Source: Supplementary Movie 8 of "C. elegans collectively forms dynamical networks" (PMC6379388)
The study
The authors grow very large numbers of C. elegans dauer larvae on dog food agar, film how the crowded worms behave together on surfaces, vary outside conditions and the worms' own motility, and compare the worms with a simple agent-based model.

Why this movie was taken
It belongs to the optogenetic experiments. The worms are strain ZX899 (lite-1(ce314); mec-4p::ChR2), light-insensitive mutants with the blue-light-activated channel channelrhodopsin-2 in the six touch neurons. Here all-trans-retinal (ATR), the cofactor ChR2 needs, was not given, so this is the control for movies made with ATR. The view is a single panel of worms, many gathered in bundles, on the inner surface of a Petri plate lid, in greyscale with no fluorescent readout. Blue light (about 165 µW per square mm) is given for 0.5, 1.0 and 2.0 s; light blue shading marks each illumination. The printed clock runs from 0.0 to 134.7 s; playback is 6.7 times real time. Scale bar 1 mm.

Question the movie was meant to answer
Without ATR, do the bundles of worms respond to blue light, and does it depend on how long the light is on?

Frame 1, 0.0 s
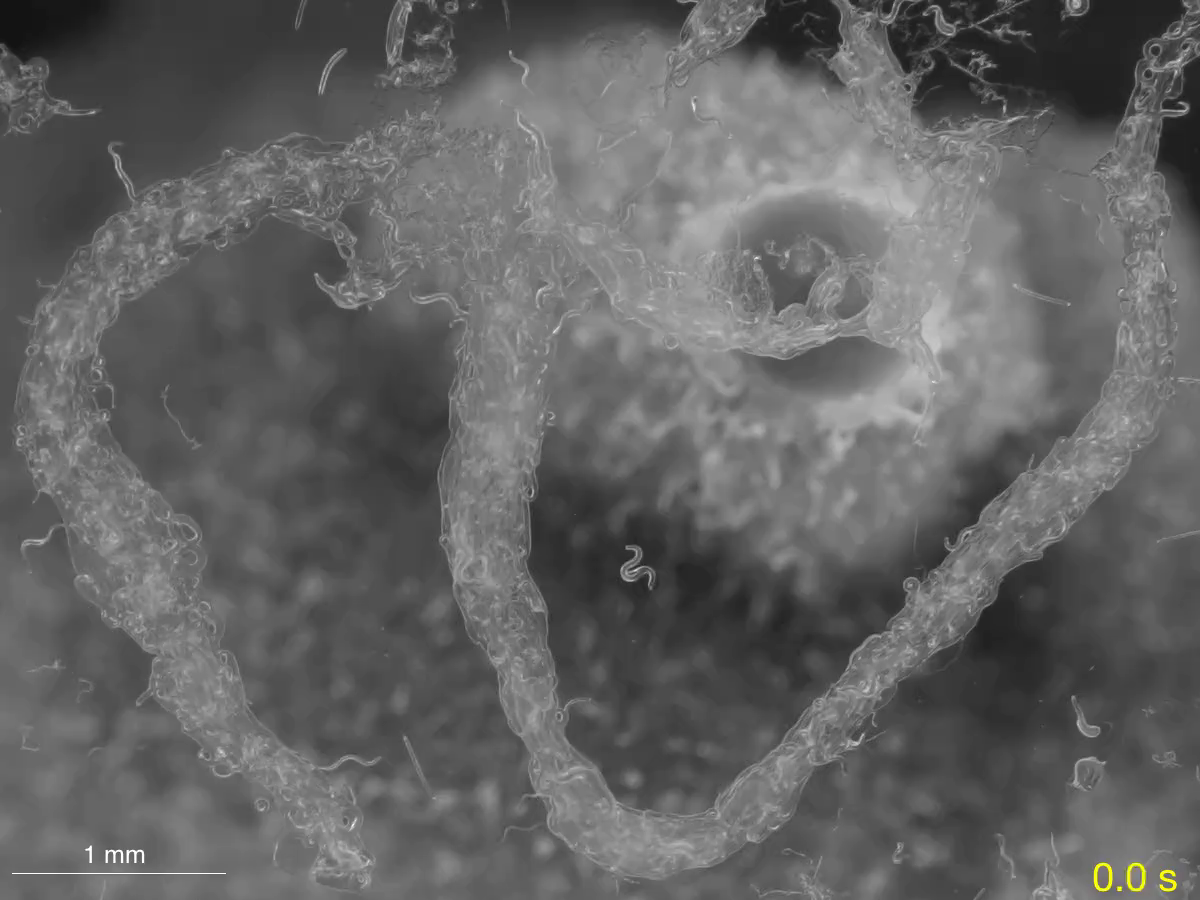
Hundreds of dauer larvae have gathered into a connected network on the lid, with thick bundles meeting at junctions and a few single worms on the bare surface between them. Each bundle is about 0.3 to 0.4 mm across, many body widths of a dauer, so it is a crowd several worms deep rather than a file. The worms probably cohere through the surface tension of the thin water film around them, and the smooth, continuous bundle edges fit that. Bodies lie bent and tangled inside, while some heads or tails project and curl at the margin. One isolated worm holds a deep S-bend, a posture of undulation, though a single frame cannot show movement.

In C. elegans, the six touch neurons (ALM, AVM, PLM and PVM) sense gentle touch and drive command interneurons that trigger reversal or forward escape. Here they carry ChR2, which needs retinal to pass current when lit. Worms do not make enough of it, so without ATR the channel should stay essentially silent, and lite-1 loss removes most native blue-light avoidance. The pulses therefore test whether light or heating alone disturbs the bundles.

No illumination is marked yet, so this is the unstimulated baseline: intact bundles, with no sign of dispersal.

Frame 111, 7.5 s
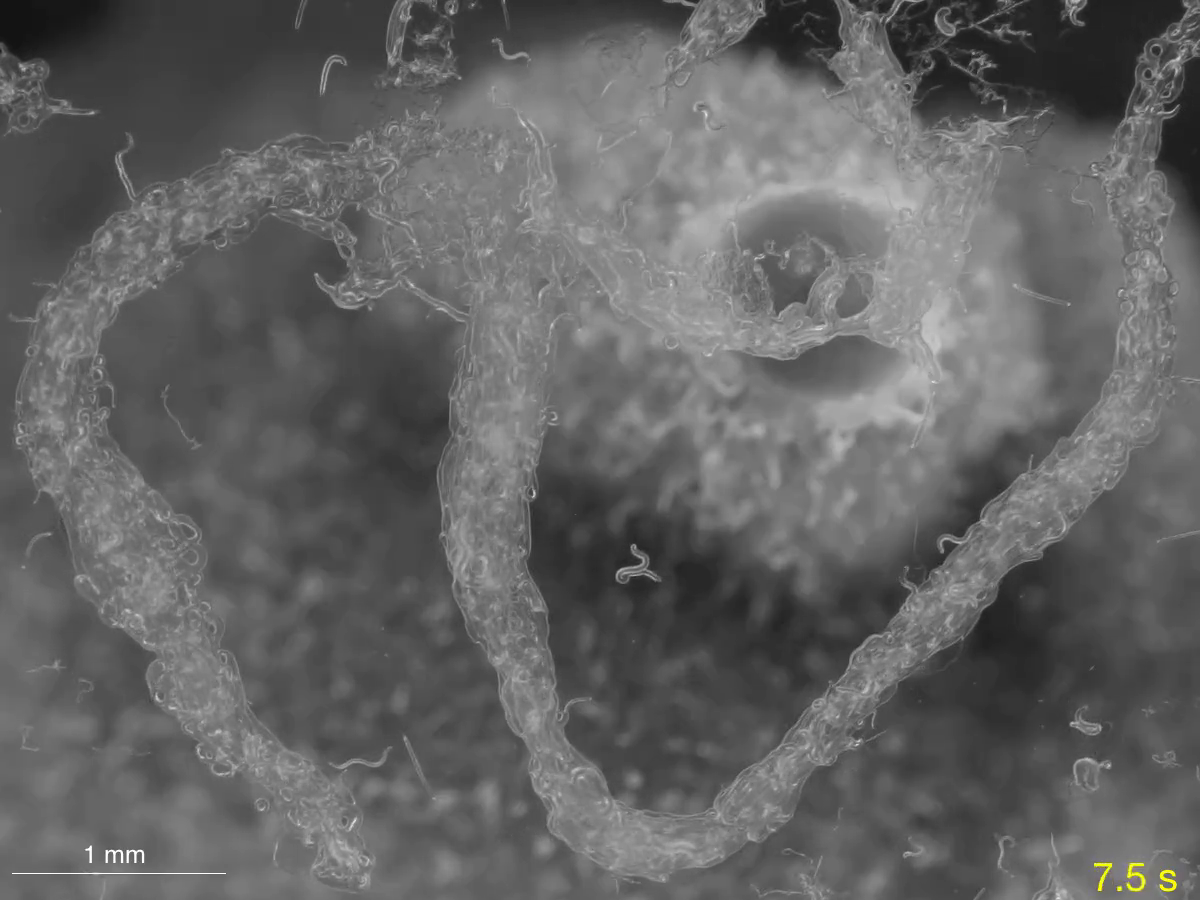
The worms are active inside a bundle network that holds its shape, so the quiet baseline is a balance between individual undulation and whatever binds the group. Over 7.5 s the worm textures within the bundles reshuffle, while the outlines and junctions stay nearly fixed. At the margins, heads or tails bend out and sweep. One worm along the right-hand bundle pushes a curved end further out, and beside the central junction a bent body straightens to span the gap to the neighbouring bundle. None of these movements sheds a visible crowd of worms. Probably opposing pushes largely cancel, while capillary adhesion keeps protruding bodies attached.

The isolated "worm" flexes without leaving its place and now shows three arms, so my earlier reading of a single S-bent animal may be wrong: it could be two worms stuck together. Several straight worms do not move and may be quiescent, as dauers often are, or dead. No illumination is marked, so this motion is spontaneous and sets the reference for the pulses.

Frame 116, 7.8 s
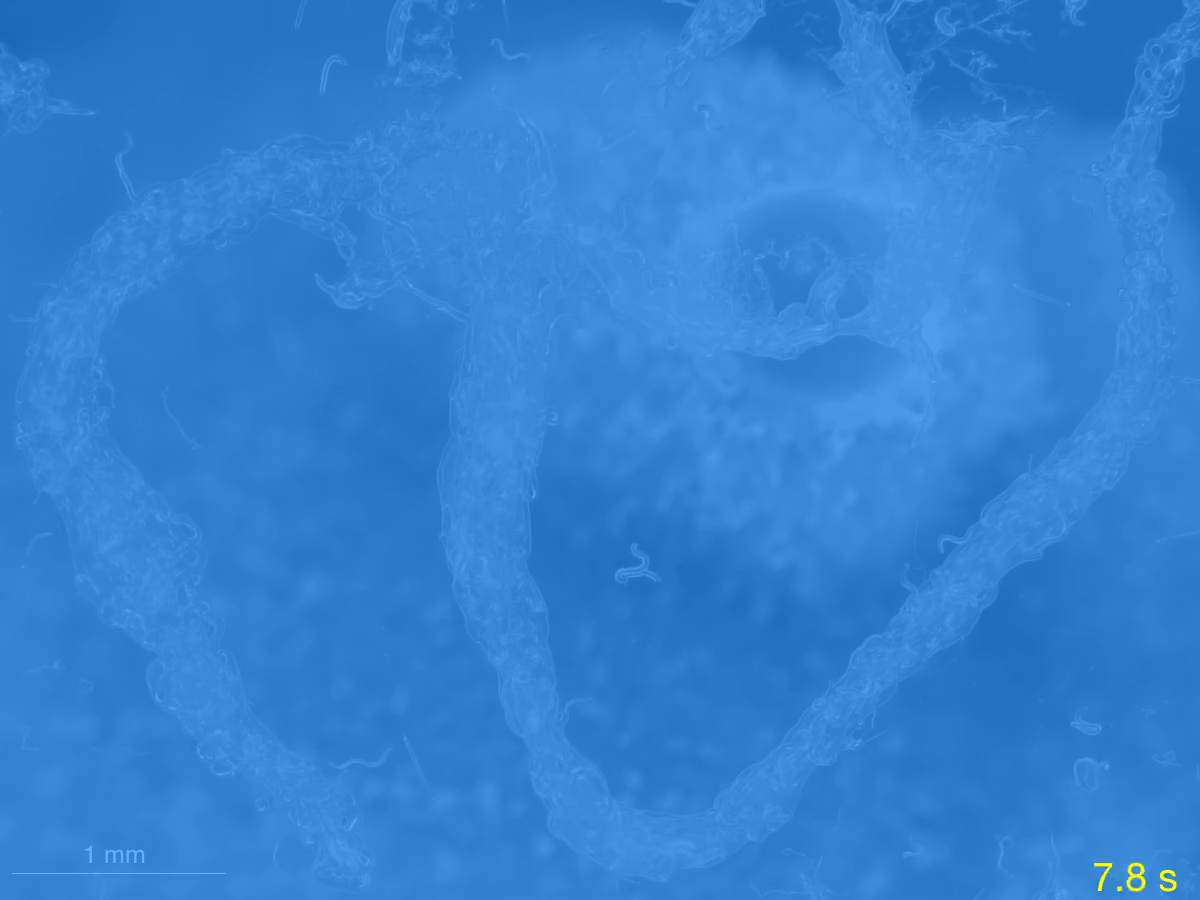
The first light pulse has begun, and the bundles have not visibly reacted at this early point. In the at most 0.3 s since the last frame, bundle outlines, junctions and the thin bridges of worms around the opening all stay in place. The curled body at the edge of the right-hand bundle and the isolated three-armed group also keep their postures. The shading that marks the pulse lowers contrast, so slight twitches within the bundles could be missed.

With retinal bound, ChR2 opens within milliseconds of blue light, and touch neurons driven this way in other experiments usually trigger a reversal or acceleration within about a second. Without ATR, the channel probably passes almost no current here, so the command interneurons receive no touch signal. The stillness fits that, but it is not yet evidence: even responsive worms might have moved little by now. The seconds after the pulse are the real test.

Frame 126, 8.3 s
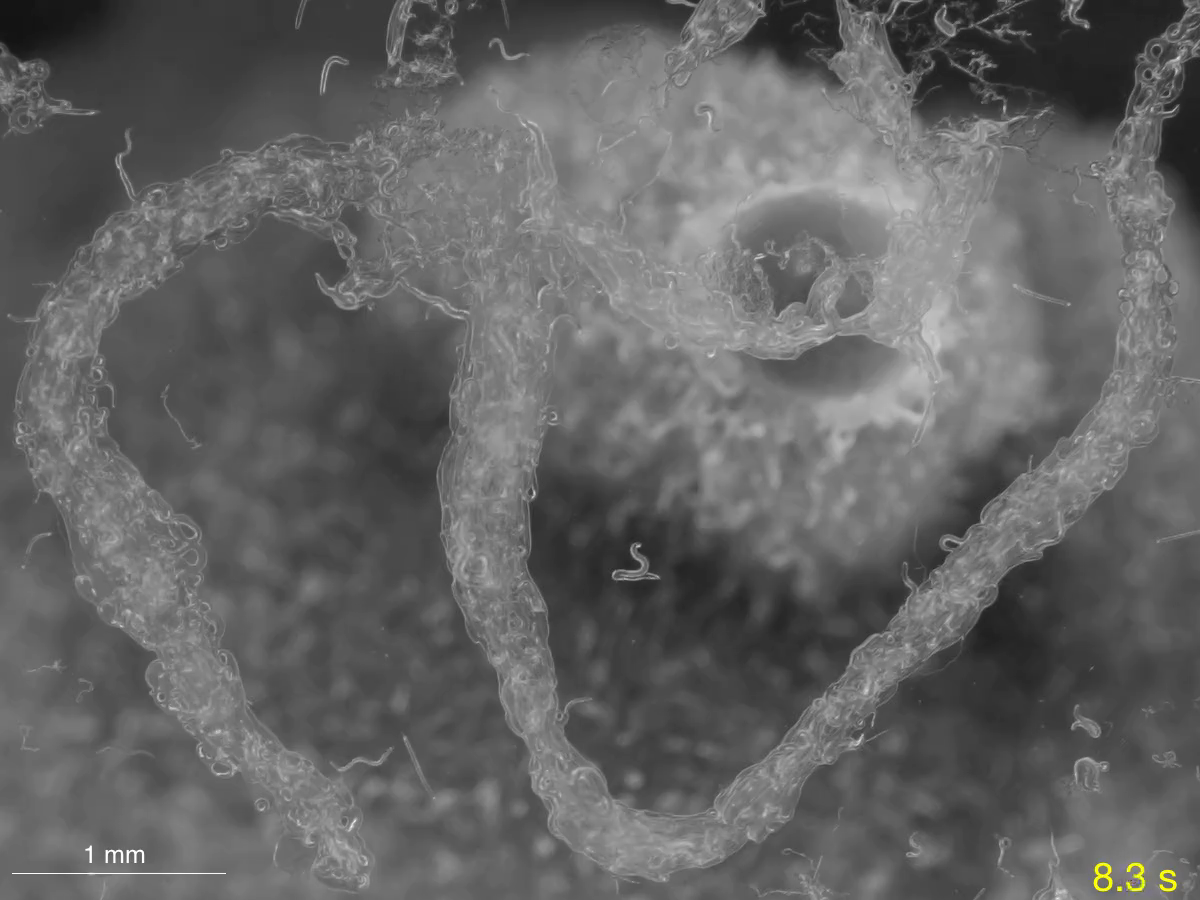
The bundles come through the first pulse intact, with no synchronized twitch, contraction or shedding of worms up to its end. The light goes off between 8.0 and 8.3 s, which fits the 0.5 s exposure, and with contrast restored the bundle margins, the junctions and the thin bridges of worms across the opening all lie where they were. The isolated group flexes slightly, its lower arms flattening into a straighter base, and the hooked end on the right-hand bundle stays curled. Both are within the range of the spontaneous movement seen before the light.

In other experiments, touch neurons with retinal-loaded ChR2 often begin to drive reversals within about this time, so the lack of any shared movement is weak evidence that the channel is nearly silent here. A delayed response is still possible, because signals must pass through command interneurons to muscle, and a tightly packed bundle could take seconds to loosen. Small movements inside the bundles also cannot be ruled out.

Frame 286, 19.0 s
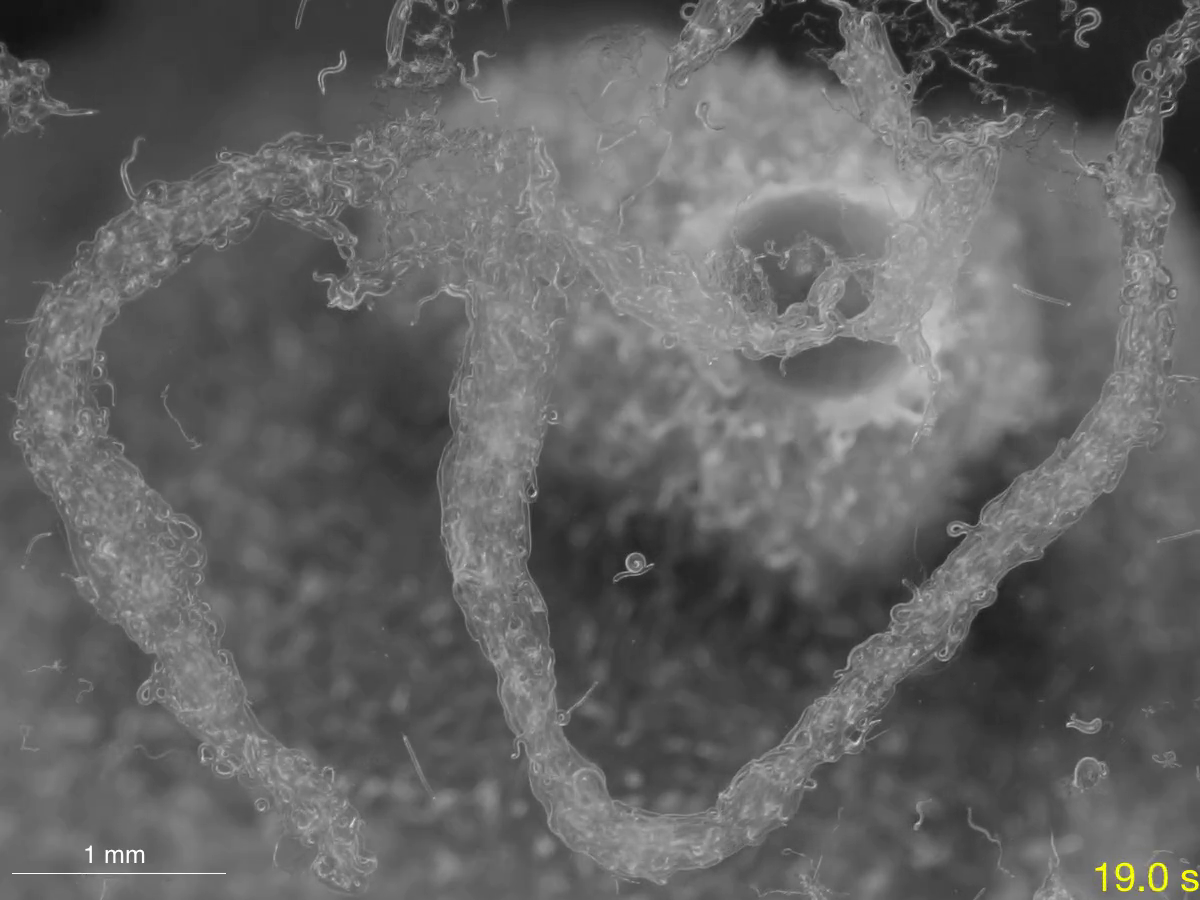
The bundles keep their shape for nearly 11 s after the 0.5 s pulse, so the delayed loosening I left open does not appear: thickness and junctions persist and no crowd sheds from any margin. The worms inside them, however, stir briefly. About 1 s after the light their movement is roughly 1.4 times the earlier dark level, most clearly in the right-hand bundle, and it fades over the following seconds. Light, slight warming or a disturbance at switching could each cause this.

This pulse says little about ChR2. In the authors' matching movie with ATR, 0.5 s of light also caused no obvious change in the aggregates, so only longer light can separate the two conditions.

Beside the central junction, the worm that spanned the gap withdraws and ends bent against the central bundle, breaking the bridge, while another stretches out straight from that bundle's lower side.

The isolated group now reads as two worms: one winds into a tight flat coil by 13.6 s and stays coiled, the other lies beneath it. Capillary forces in their small water film probably help hold the coil.

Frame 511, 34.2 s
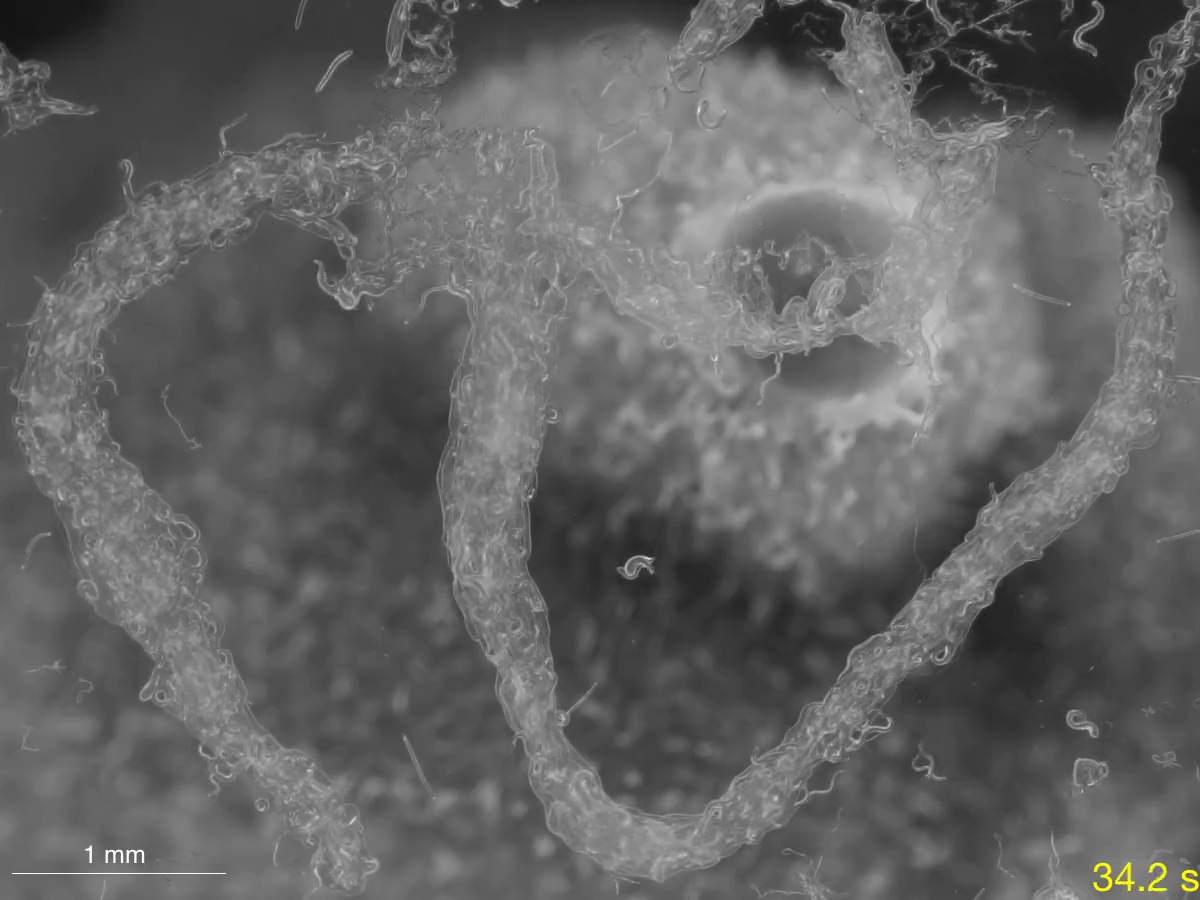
The worms keep exchanging places at the bundle surface while the network holds, now about 26 s after the first pulse, with no illumination marked. On the right-hand bundle, the curled body that had projected since the start shrinks back to a small loop by 26 s and is no longer projecting by about 29.5 s. On that bundle's lower side another worm stretches out, still attached. Outward bending and reabsorption therefore both continue, and capillary pull probably favours the return.

The same stickiness probably acts between single worms. Two free worms below this bundle draw together from about 26 s, touch by 31.5 s and end tangled, perhaps a first step in how bundles gather members. Contact does not lock posture, though: the isolated coil loosens from about 25 s, when one end reaches out, and becomes an arch by about 33 s, so muscle can overcome the film's hold. These unsynchronized events, at a bundle activity that has settled to a steady level, set the baseline for the longer pulses.

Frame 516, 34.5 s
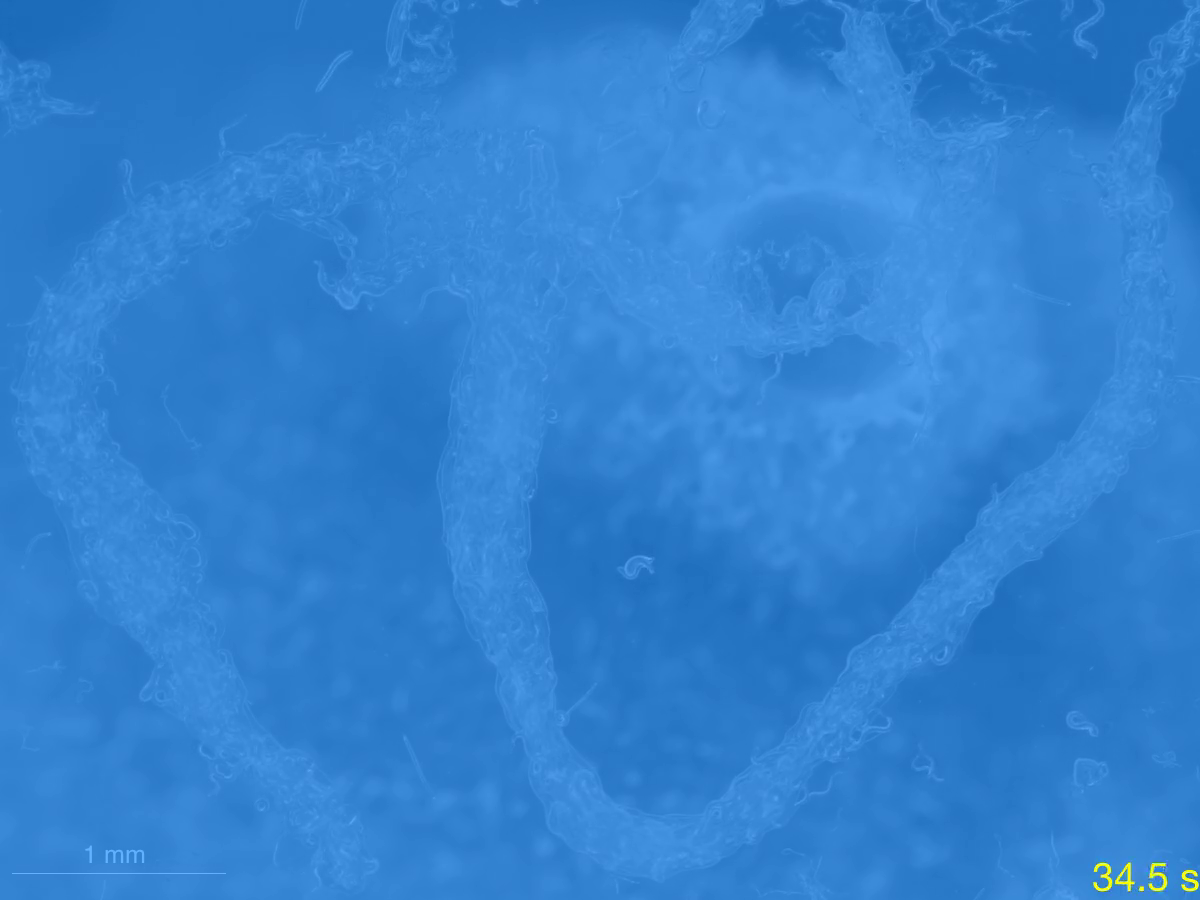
The second pulse has started, and the worms have not visibly responded in its first 0.3 s or less. Bundle margins and junctions hold, and the worms bridging the opening keep their positions. The isolated arch, the tangled pair and the worm stretched from the right-hand bundle's lower side also keep their postures. The shading again hides slight twitches, and this is too early to count as a missing response.

If this is the 1.0 s exposure, it delivers twice the light dose of the first. That makes it a stricter test for weak routes to activation: a few ChR2 molecules might carry retinal made from vitamin A in the dog food, and worms lacking LITE-1 still have a minor light sensor, GUR-3, in other neurons. A longer pulse could let such small currents build toward an escape command, or warm the worms more. Any such effect should appear as movement shared across bundles, unlike the scattered bending seen so far.

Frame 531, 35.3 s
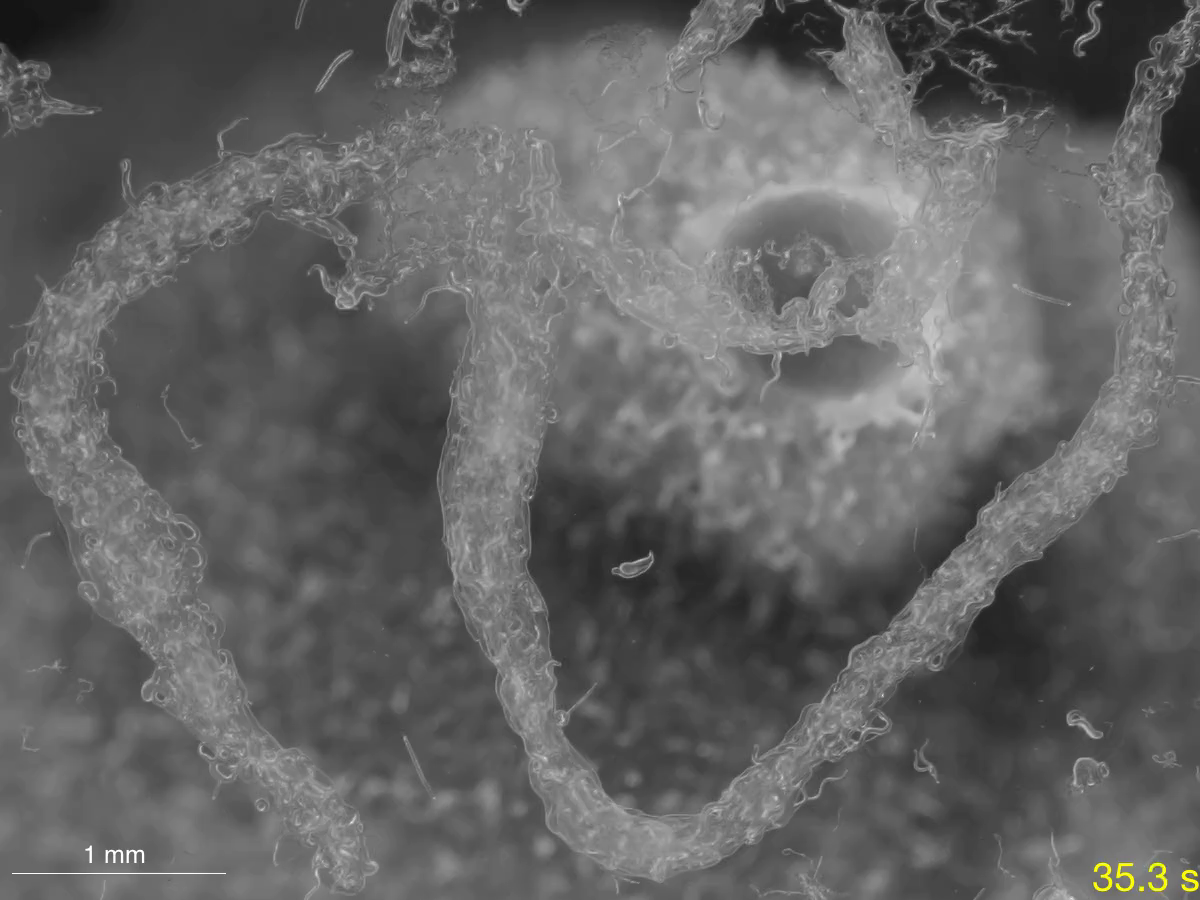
The bundles also come through the second pulse without loosening. The light is still on at 35.0 s and off by 35.3 s, which fits the 1.0 s exposure, and the bundle margins, the junctions and the worms bridging the opening hold their positions throughout. Doubling the exposure has therefore not produced an immediate group escape, as expected if ChR2 without retinal passes too little current to engage the command interneurons.

The worms may still sense something. Texture within the bundles moves at its dark rate early in the light and somewhat faster in the last part, although only one interval this late in the light can be compared and the shading lowers contrast. Free worms move as well: the isolated pair's arch begins to lower by 34.8 s and lies nearly flat along its partner by 35.3 s, and the tangled pair below the right-hand bundle shifts into a V. A change this quick fits muscle relaxing or bending while the water film pulls bodies together. Both groups also changed posture in the dark, so coincidence remains possible, but a weak response to light or warmth cannot be excluded. A delayed bundle response remains to be tested.

